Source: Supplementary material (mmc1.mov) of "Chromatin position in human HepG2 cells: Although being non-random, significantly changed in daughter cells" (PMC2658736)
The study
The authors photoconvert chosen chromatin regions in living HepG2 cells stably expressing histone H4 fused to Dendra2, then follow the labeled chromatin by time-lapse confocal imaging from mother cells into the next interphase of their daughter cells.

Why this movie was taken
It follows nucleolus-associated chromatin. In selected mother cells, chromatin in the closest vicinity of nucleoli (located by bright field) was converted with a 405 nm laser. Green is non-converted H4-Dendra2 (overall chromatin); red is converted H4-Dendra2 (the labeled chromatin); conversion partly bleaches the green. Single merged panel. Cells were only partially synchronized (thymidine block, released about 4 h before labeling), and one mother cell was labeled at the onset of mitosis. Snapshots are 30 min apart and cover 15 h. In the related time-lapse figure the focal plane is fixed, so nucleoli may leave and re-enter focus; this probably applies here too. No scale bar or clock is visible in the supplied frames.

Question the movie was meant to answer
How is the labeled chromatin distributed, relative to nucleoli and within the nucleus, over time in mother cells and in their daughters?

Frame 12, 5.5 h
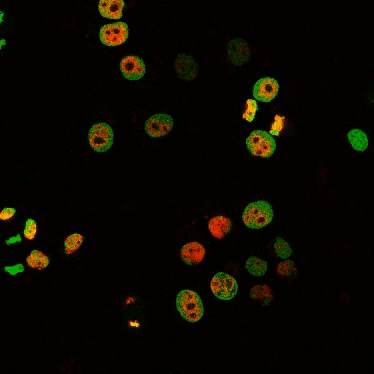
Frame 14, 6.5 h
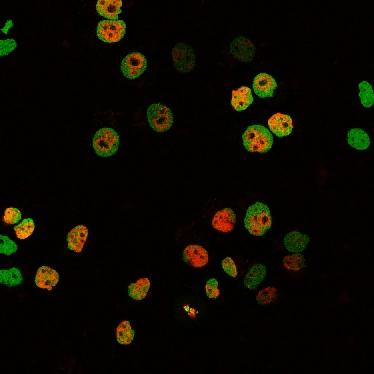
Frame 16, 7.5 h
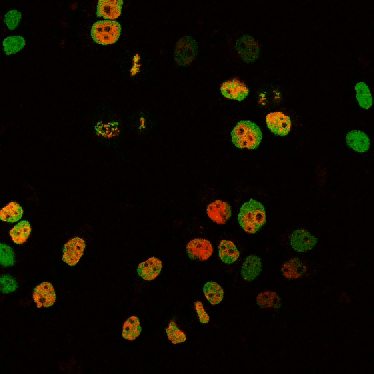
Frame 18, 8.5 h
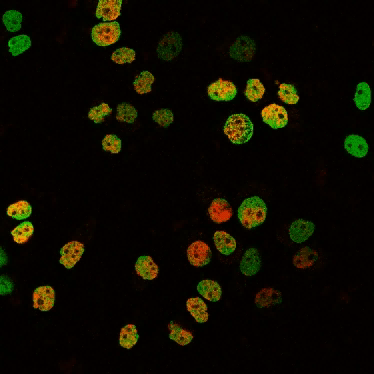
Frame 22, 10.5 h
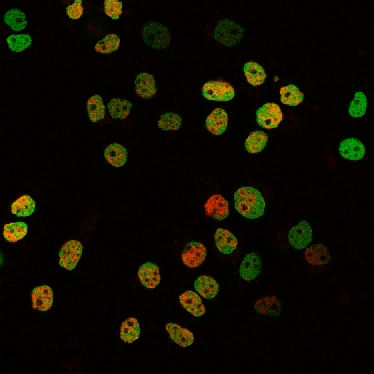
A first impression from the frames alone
Mitotic cytoplasm seems to hold a faint pool of non-converted H4-Dendra2 with little converted H4. Seen: a very dim, roughly cell-shaped haze of non-converted signal surrounds these plates. No matching converted haze is evident, although the plates carry both forms. Known: new histones are held in soluble chaperone-bound pools before deposition, and envelope breakdown lets soluble nuclear protein spread through the cell. Inference: the free pool is non-converted because it was made after conversion or lay outside the converted zone, while converted H4 stays on chromatin. If real, mitosis briefly exposes the source of new H4, which would help explain the rise in non-converted signal that the notes could not assign. Scattered light or different channel gains could also produce it.

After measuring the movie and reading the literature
Dividing cells show a mostly unlabeled histone haze
In this one movie, all 11 in-focus liver cancer cells caught in early division from 4.5 hours on were filled with a faint green glow, probably free tagged histone H4, while the laser-converted red form stayed mostly on the chromosomes; three dim cells dividing earlier lacked the glow.

The first reader saw a dim green haze around three metaphase plates with no matching red. The haze is real and general for this movie from 4.5 h on: 11 of 11 in-focus cells in prometaphase or metaphase exceed every one of 192 interphase surroundings (excess 1.9-7.7 levels, against a control maximum of 1.53). It fills the rounded cell and ends at a sharp border instead of fading from the plate, so it is not scattered light. It appears between one snapshot and the next and is largely lost during exit from mitosis, though five anaphases still show it.

Three measurements count against a simple story. First, 0 of 3 metaphases at 0-3.5 h have haze. Second, these cells are dim, but another equally dim cell at 5.0 h has strong haze, so neither brightness alone nor a constant autofluorescence explains all cells. Third, one unconverted cell of uncertain stage has none, while unconverted cells at the left edge do.

Red is weaker than expected. If the haze had the color of the plate, red would rise 3-10 levels; it falls short in 9 of 9 cells. But compression pushes red down by about 1.5 levels where haze is purely green, as an unconverted cell shows. After that correction the red share is below 0.3 of the plate's in 5 of 9 cells and 0.36-0.55 in 4 of 9. The haze is poor in converted histone, not free of it. Re-compression tests separate only the full plate ratio firmly from zero.

What is untested: no raw channels, untagged mitotic cells, mobility or synthesis block are available. My best explanation, about 75%, is soluble H4-Dendra2 released at envelope breakdown. Soluble H3-H4 pools are established (PMC9122598). Green autofluorescence of mitotic cytoplasm remains open at about 17%. Whether the pool was made after conversion is about even: free protein should have turned partly red in the beam, but beam time is unknown, and the red share does not fall steadily with time. Nothing tests whether this pool feeds the later green rise.

The source paper, read through its Discussion with all four figures viewed, mentions histone exchange but no mitotic pool; panels of Figs. 1C and 4C hint at a green tint too faint to measure. No other movie exists to repeat it. What remains new is modest: one movie in which a probable free H4 pool becomes visible in mitosis and differs in color from the chromosomes.

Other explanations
1. Green autofluorescence of rounded mitotic cytoplasm, about 17%. For: green, cell-shaped, transient, not proportional to nuclear brightness, strong in one dim cell. Against: 0 of 3 metaphases at 0-3.5 h show it, and haze varies from 1.9 to 7.7 between cells. No untagged control, so open.
2. Scattered or out-of-focus light, about 3%. Against: plateau and edge, little red, and none around 192 interphase nuclei. For, in two cells only: out-of-focus mitoses in frames 9 and 15 have green and red haze (red +2.1 to +2.2); they are not in the count.
3. Free Dendra2 or a cleaved fragment, about 4% as sole source. Against: one main anti-Dendra band at fusion size (Fig. 1E); a minor fragment is not excluded.
4. Codec or display making the green haze, about 1%: 11 cells with cell outlines argue against. The codec does alter red.
5. Origin: pool older than conversion but little exposed to the beam, about 50%, equal to post-conversion synthesis.

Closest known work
Nearest opened: PMC9122598 (passages): NASP keeps a soluble H3-H4 pool in human cells. Same: a non-chromatin H4 pool exists. Differs: biochemical; the passages read have no live mitosis and no old/new color comparison. What is left as new: in this movie only, a visible mitotic haze with less converted signal than the chromosomes.
PMC6166134 (opened, passages): released H4-EGFP joins a soluble pool, goes onto replicating chromatin, and is on mitotic chromosomes at 48 h. No mitotic cytoplasmic pool in the passages read.
PMC6095493 (opened, passages): photoconverted Dendra2-histone H1 moves between nuclei through semi-open mitosis in Aspergillus. Differs: linker histone, fungus, and the converted form moves.
PMC6560220 (opened, passages): core histones assemble on injected DNA beads after mitosis in mouse eggs.
PMC10058107: abstract in search only.
Kimura and Cook 2001, cited in the source: a guessed id did not open; it may already describe free H4-GFP. Not checked.

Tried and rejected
Plate scatter: rejected by shape, color and 192 interphase controls. Strict 'no converted haze': rejected; codec offset hides red, and 4 of 9 cells may carry 0.36-0.55 of the plate's share. Haze proportional to expression: not supported (dim cell at 5.0 h has 4.8). Build-up with time: 0 of 3 before 4 h, 11 of 11 from 4.5 h, but confounded by brightness, and there is no further rise after 5 h. Steady fall of red share with time: not seen. Fixed stage of disappearance: not seen. Out-of-focus cells as a quantitative red control: only qualitative. JPEG stand-in: at qualities 30 and 75 the no-red baseline moved up to +1.8, so only red at the full plate ratio is firmly separated. Absolute pool size not claimed: display scaling unknown.

